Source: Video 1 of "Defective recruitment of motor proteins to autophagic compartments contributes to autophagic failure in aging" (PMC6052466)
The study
The authors compare autophagy in cells and livers of young (4-month) and old (about 24-month) C57BL/6 male mice, and examine the movement of autophagic vesicles and the motor proteins on them.

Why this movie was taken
It is part of a cell-free motility assay. Vesicles isolated from mouse liver were flowed into a 5 µl microscopy chamber precoated with immobilised, Taxol-stabilised fluorescent microtubules (red). After binding, they were stained with an antibody to LC3, which marks autophagosomes (green). ATP is then added, so any motors still on the vesicles can work. There are no cells in the field. Single panel, 54 frames, 300 by 168 pixels; no clock or scale bar is printed, and the frame interval is not stated.

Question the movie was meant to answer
Do autophagosomes isolated from the liver of mice of this age move along microtubules in vitro when ATP is supplied, and which ones?

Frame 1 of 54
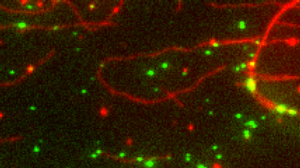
Autophagosomes taken out of liver cells are sitting on an artificial track, where any directed travel must be powered by motors that survived isolation on their membranes. In the living hepatocyte, an autophagosome encloses cytoplasmic cargo and carries lipid-anchored LC3, which the antibody detects here on the outer face. Dynein pulls such vesicles toward microtubule minus ends and kinesins toward plus ends; in many cells this transport helps bring them to lysosomes for fusion and degradation. Here Taxol keeps the microtubules from depolymerising and the glass holds them, so ATP hydrolysis by vesicle-bound motors is what the assay tests.

In this frame LC3-positive vesicles are already docked: several line the short microtubule at the bottom, and the brightest sit on the thick, curved filament at the right, probably a bundle, where they may be clusters of vesicles. Many others lie away from any visible microtubule, probably stuck to the glass; they have no track and should stay put, which makes them a useful reference for drift. Docking alone does not prove motor engagement, since other proteins or nonspecific contacts can also hold a vesicle. Microtubule polarity is unmarked, so direction alone will not separate dynein from kinesin. One frame cannot yet show who moves.

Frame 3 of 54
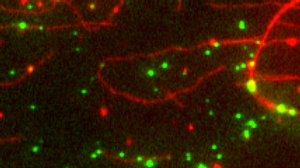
One small autophagosome is now travelling along its microtubule, the first sign that a vesicle from this liver still carries working motors. On the long, nearly straight microtubule at the upper left, this LC3-positive vesicle moves toward the larger docked vesicle, covering nearly half the starting gap in two successive steps in the same direction. It stays on the filament, while vesicles on bare glass barely shift, so stage drift or bulk flow cannot explain it. Most likely dynein or a kinesin is walking on ATP; sliding by diffusion along the lattice remains possible until the run proves longer. The microtubule picture is one still repeated in each frame, so movement of the track itself has to be judged from the vesicles docked on it.

The larger vesicle ahead holds its place on the same microtubule. It may lack active motors, have opposing motors in balance, or be stuck to the glass. On the thick bundle, the largest LC3-positive body makes a first small shift toward the two clusters ahead, only a fraction of its width, which is not yet a run. The two clusters and the vesicles along the short lower microtubule stay docked, which supports the earlier caution that binding alone does not mean transport.

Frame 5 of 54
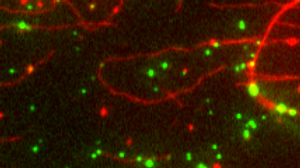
The small autophagosome has closed the gap along the long microtubule at the upper left and now sits against the larger vesicle, their LC3 signals touching. Four successive steps, all in one direction and fairly even, make diffusion along the lattice unlikely and favour a processive motor. Contact at this resolution does not show fusion, and the larger vesicle has not been pushed along.

A second cargo is now clearly running. The largest LC3-positive body on the thick bundle, which had made only one small shift before, creeps along it toward the two clusters ahead, which hold still. Its steps are about a third as long as the small vesicle's, but they continue in the same direction and lengthen, while nearby vesicles on the glass stay put. Fluid drag alone should slow such a cargo little; more likely opposing motors or extra attachments to several microtubules act as a brake. If it is a cluster, one active vesicle may be towing passive ones. Vesicles on the short lower microtubule remain docked.

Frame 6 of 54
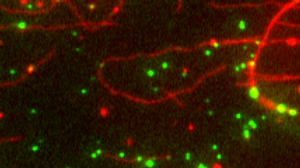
The large LC3-positive cargo on the thick bundle keeps advancing toward the two docked clusters. It takes another step in the same direction and uncovers bundle behind it, while the clusters ahead, smaller vesicles docked behind it on the same bundle and neighbours on the glass all hold position. Those fixed companions suggest that the cargo is moving over its track rather than riding on a sliding microtubule; the microtubule image, a repeated still, cannot show this by itself. Its repeated one-way progress makes a motor-driven run more likely than lattice diffusion, though it does not tell us whether dynein or a kinesin is pulling.

At the upper left, the small autophagosome's separate LC3 shoulder has now disappeared into the larger vesicle's signal. It probably moved close enough that the two can no longer be resolved. Fusion is possible but unproven, and detachment would also remove the shoulder. The larger vesicle still has not been carried along. Vesicles on the short lower microtubule remain docked.

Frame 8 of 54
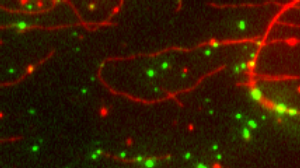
The large LC3-positive cargo on the thick bundle is still being hauled toward the two docked clusters. It takes two more short steps along the curve while the clusters hold still. The run has now continued one way since it began, without a reversal or a clear pause, which further weakens diffusion along the lattice. If opposing motors are slowing this cargo, one team is winning steadily rather than trading control, because an even tug-of-war would probably produce stalls or turns. Drag from passive tethers would fit the slow, steady advance just as well.

Several small vesicles on bare glass shift slightly in different directions, probably jiggling on loose attachments. A vesicle on the short lower microtubule moves no farther than these, so it cannot yet be called motile. At the upper left, the larger vesicle remains in place and the small autophagosome has not reappeared as a separate signal, leaving contact, fusion or detachment unresolved.

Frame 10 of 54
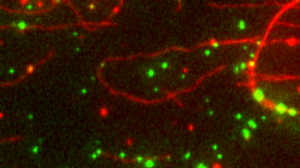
The large LC3-positive cargo is still advancing along the thick bundle, narrowing the gap to the two docked clusters, which hold still. Its second step looks shorter than the first, but one small step cannot separate real slowing from uncertainty in locating so large a body. The direction has not reversed, so a sustained motor-driven run under drag remains the best reading.

At the far left, a small LC3-positive vesicle with no visible microtubule beneath it takes two similar steps the same way, toward the bottom of the field. It moves farther than the large cargo does, while its neighbours stay nearly fixed, which argues against drift or flow. This qualifies my early expectation that all off-track vesicles would stay put: it may be following a microtubule too dim to see, or it may be loosely attached and diffusing. Two steps cannot decide; a longer straight path would favour a motor. Vesicles on the short lower microtubule and the larger one at the upper left remain docked.

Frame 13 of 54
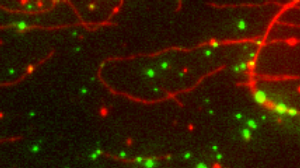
The large LC3-positive cargo is still moving along the thick bundle toward the two docked clusters, but its motors gain less ground with each frame. Its three steps here shrink in turn, the last hardly resolvable, all in the same direction, while the clusters hold still. Taken with the short step noted earlier, this makes slowing more likely, though not certain. Extra tethers or opposing motors could be adding load as it rounds the bend, or fewer motors may be engaged. It has not reached the clusters, so direct contact with them is not yet the brake.

The small off-track vesicle at the far left has turned back: it pauses, then moves away from the bottom of the field, against its earlier direction. That weakens my suggestion of a motor on an unseen microtubule and favours a loosely held vesicle diffusing near the glass, although bidirectional transport remains possible. Vesicles on the short lower microtubule and the larger one at the upper left stay docked, so sustained transport remains limited to very few vesicles.

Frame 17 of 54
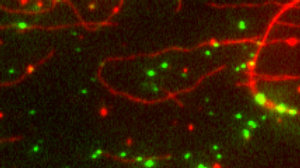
The large LC3-positive cargo keeps its grip on the thick bundle but is now barely creeping. It stalls at first, then edges toward the two docked clusters over the last three frames, gaining only a small fraction of its own width in all. Because the clusters hold still and the direction has not reversed, motor-driven movement under growing load remains the best guess, and the slowing noted earlier looks more convincing. A gap still separates it from the clusters, so its brake probably lies in the cargo or the bundle, such as extra tethers, opposing motors or crossing filaments. Falling ATP cannot be excluded, since no other vesicle is running for comparison.

The off-track vesicle at the far left drifts a little farther away from the bottom of the field, about as far as the cargo moves, so displacement alone does not identify a motor. The other docked vesicles hold position. LC3 signals dim across the field, more likely bleaching or slight defocus than loss of LC3.

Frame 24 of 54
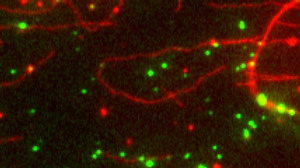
The large LC3-positive cargo on the thick bundle is still attached and creeping toward the two docked clusters, now by a few small gains separated by near-stalls. Over seven frames it covers well under its own width, far less than during its early run. The middle cluster ahead of it stays put and bare bundle still separates the two, so collision is not the brake. Motors working against heavy load or tethers, with brief slips forward, would fit; at steps this small, random settling along the lattice is no longer easy to exclude.

On the short lower microtubule, a small vesicle beside the largest docked one, still since the start, steps along the filament toward that neighbour by about half its own width at frame 23 and keeps the gain at frame 24. An off-track vesicle moves almost as far over the interval, so one step is not yet transport. Near the centre, a diffuse LC3 haze is gone after the first frame, probably an unbound vesicle passing out of focus. Most docked vesicles remain immobile, and no established new run has begun.

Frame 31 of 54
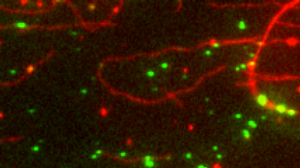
A small autophagosome on the short lower microtubule is now advancing in steps, the clearest on-track movement since the early runs and a sign that ATP-driven motors are probably still working. After its first shift it waits, slips back a little at frame 27, then gains ground at frames 28, 30 and 31 with a pause between. Altogether it moves a little more than its own width along the filament and reaches the side of the largest docked vesicle, their LC3 signals touching from frame 28. That larger vesicle stays put and off-track vesicles move less, so drift does not explain it. Several gains in one direction, separated by pauses, fit a motor working against a restraint; diffusion along the lattice is less likely but not excluded, given the slip. The contact does not show fusion.

The large cargo on the thick bundle has essentially stalled short of the docked clusters. If the small vesicle's advance is motor-driven, falling ATP becomes a weaker explanation for that stall, and load or tethering a better one. Many spots, on and off track, look stretched at the end, so that is image blur, not vesicles deforming.

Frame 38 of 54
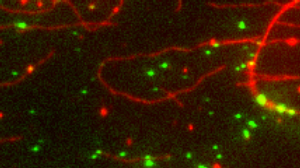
Net transport on the microtubules has essentially stopped: no LC3-positive vesicle makes a run over these seven frames. The large cargo on the thick bundle stays attached short of the docked clusters without measurable gain, so its long slowdown has ended in a stall. The small autophagosome on the short lower microtubule has reached the side of the largest vesicle there and gains nothing more; it rocks back and forth by about half its width, then settles beside its neighbour from frame 37. A physical block by that neighbour, adhesion to it, or loss of motor activity would each end the advance, and spent ATP becomes harder to dismiss as both cargoes stop.

A small vesicle where the left-hand filament meets the bundle hops along that filament, away from the bundle, by about half its width at frame 36. One hop could be a motor or a flexible tether. Off-track, loosely held vesicles at the far left shift by less than their own widths toward the bottom of the field, then settle. One of them has already reversed more than once, which fits confined diffusion on a flexible attachment better than a motor run.

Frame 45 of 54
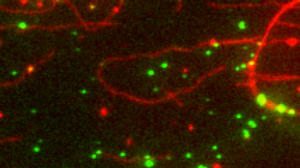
The stall holds: no LC3-positive vesicle makes a run, leaves its microtubule or newly lands on one over these seven frames. The large cargo stays on the thick bundle, with the same stretch of bare bundle between it and the docked clusters, and the small autophagosome remains against its larger neighbour on the short lower microtubule. The vesicle at the junction with the bundle hops back toward the bundle at frame 43, to about where it had been before its last hop, as a flexible tether or a switch between crossing filaments would allow. The microtubule image is a repeated still, so it cannot show whether the tracks changed, but the steady places of the docked vesicles give no sign of sliding.

Holding on without stepping points to a strong attachment. If ATP has run low, kinesin and dynein would probably stay bound in a rigor-like state, as both do without nucleotide in other assays; passive tethers or stalled motor teams would look the same. The arrest of both cargoes makes a shared cause such as ATP loss plausible, but contact with a neighbour could account for the small one, and adding fresh ATP would be needed to test it. Off-track vesicles shift only slightly, no more than loose attachment or small image shifts would allow.

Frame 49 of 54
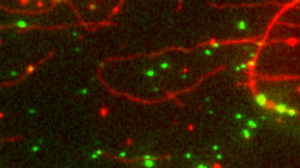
On-track transport remains arrested: the large LC3-positive cargo stays on the thick bundle with bare bundle still ahead of it, and the small autophagosome stays against its larger neighbour on the short lower microtubule. Neither has resumed since it stopped, which makes a brief motor pause less likely and favours lasting loss of stepping, through spent ATP, inactive motors or firm tethers; for the small vesicle, its neighbour may also be in the way.

The one small change is in the larger docked vesicle at the upper left, which shifts slightly to the side of its microtubule at frame 47 and stays there while other vesicles hold their places. The shift is a small fraction of its width and runs across the track rather than along it, so it looks more like a vesicle resettling on a flexible attachment than motor stepping. Some off-track vesicles shift by similar amounts in other directions, which fits loose tethering and argues against common drift.

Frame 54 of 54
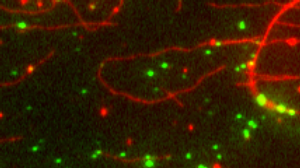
The large cargo on the thick bundle and the small autophagosome on the short lower microtubule stay arrested to the end. On the filament joining the bundle from the left, two small LC3-positive spots shift along it by about half their own widths, one at frame 53 and the other at frame 54. They move toward each other, so drift is excluded. The first, at the junction, is repeating a hop it made at frame 36 and later undid, which fits a flexible tether or switching between filaments; the second had stayed put until now, and its single jump could be a motor step or a release. The upper-left vesicle returned toward its filament by frame 50, so its sideways shift was reversible, as a flexible attachment would allow.

Off-track, a vesicle probably arrives from solution: a faint blur near the bottom is replaced one frame later by a sharp spot on bare glass a short way off. The loosely held vesicle at the far left wanders away from the bottom again, consistent with confined diffusion.

Overall, two LC3-positive cargoes made sustained early runs and a third, on the short lower microtubule, probably advanced by motor steps in mid-movie, while most stayed docked. That supports surviving motor activity, but a no-ATP control and motor inhibitors would be needed to establish ATP dependence and identify the motors.

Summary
Autophagosomes isolated from mouse liver were tested for motors that can still pull them along immobilised microtubules. Dynein or kinesin on the membrane would turn ATP hydrolysis into directed steps, as they do when delivering autophagosomes toward lysosomes in cells.

Most LC3-positive vesicles stayed docked. From frames 1 to 6, a small autophagosome on the upper-left microtubule ran one way in several steps until its signal merged with a larger docked vesicle. A large LC3-positive cargo on the thick bundle began moving at frame 3, advanced steadily to about frame 12, crept until about frame 24, and was essentially stalled by frame 31, about two of its own widths from its start and short of two docked clusters. A small vesicle on the short lower microtubule advanced in several steps between frames 22 and 31, nearly two of its own widths with a small slip back, and stopped beside a larger neighbour. Afterwards no sustained run appeared, only brief hops of small vesicles near the bundle (frames 36, 43, 53 and 54). The microtubule image is one still repeated throughout, so track movement cannot be seen; docked vesicles kept their places. Arrest probably reflects load, tethering, a blocking neighbour, lost motor activity or spent ATP.

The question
Partly. Some liver autophagosomes do move along microtubules with ATP supplied: the small upper-left vesicle (frames 1–6), the large bundle cargo (clearest in frames 3–12) and, probably, the lower vesicle (frames 22–31). Their largely one-way paths along filaments, while most neighbours held still, favour motors over drift. The hops near the bundle are too brief, and one of them too reversible, to count as transport. Movers included small and large cargoes, so size alone does not predict motility here. The paper's other movie, with the same preparation, also shows mostly docked vesicles, with one that reverses and then creeps along its filament nearly to the end. This movie has no ATP-free or inhibitor control, unmarked polarity and uncertain mouse age, so it cannot prove ATP dependence, identify the motor or show an effect of age.

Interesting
1. The large cargo slowed and stalled with bare bundle still ahead. The slowdown is well supported, its cause is not: opposing motors, tethers or falling ATP could each explain it. The lower vesicle was still stepping as the large cargo stalled, which makes falling ATP a weaker sole cause. In vesicles rebuilt with dynein and a kinesin, opposing motors added pauses without slowing the runs (PMC10662051), so gradual braking may point to tethers. Adding fresh ATP after the stall, then inhibiting dynein or kinesin separately on polarity-marked microtubules, would separate these.

2. Two small vesicles ended their movement against larger docked ones. The larger vesicle could be a roadblock, or the two could tether or fuse; the LC3 antibody might also crosslink them. I am confident of the lower contact, less so of the upper-left vesicle's fate, since it could have detached. Repeating with Fab fragments and a membrane- or content-mixing dye would test this.

3. Most vesicles on microtubules bound without travelling. Isolated phagosomes on microtubules are also mostly stationary or diffusive (PMC11130734), so this need not mean damage. LC3 was first found as a partner of the MAP1 microtubule-associated proteins (PMC4783353), so it may help hold vesicles without motors; this is a guess. Staining motors on each vesicle, and testing motor-stripped vesicles with LC3 blocked or removed, would show what holds them.

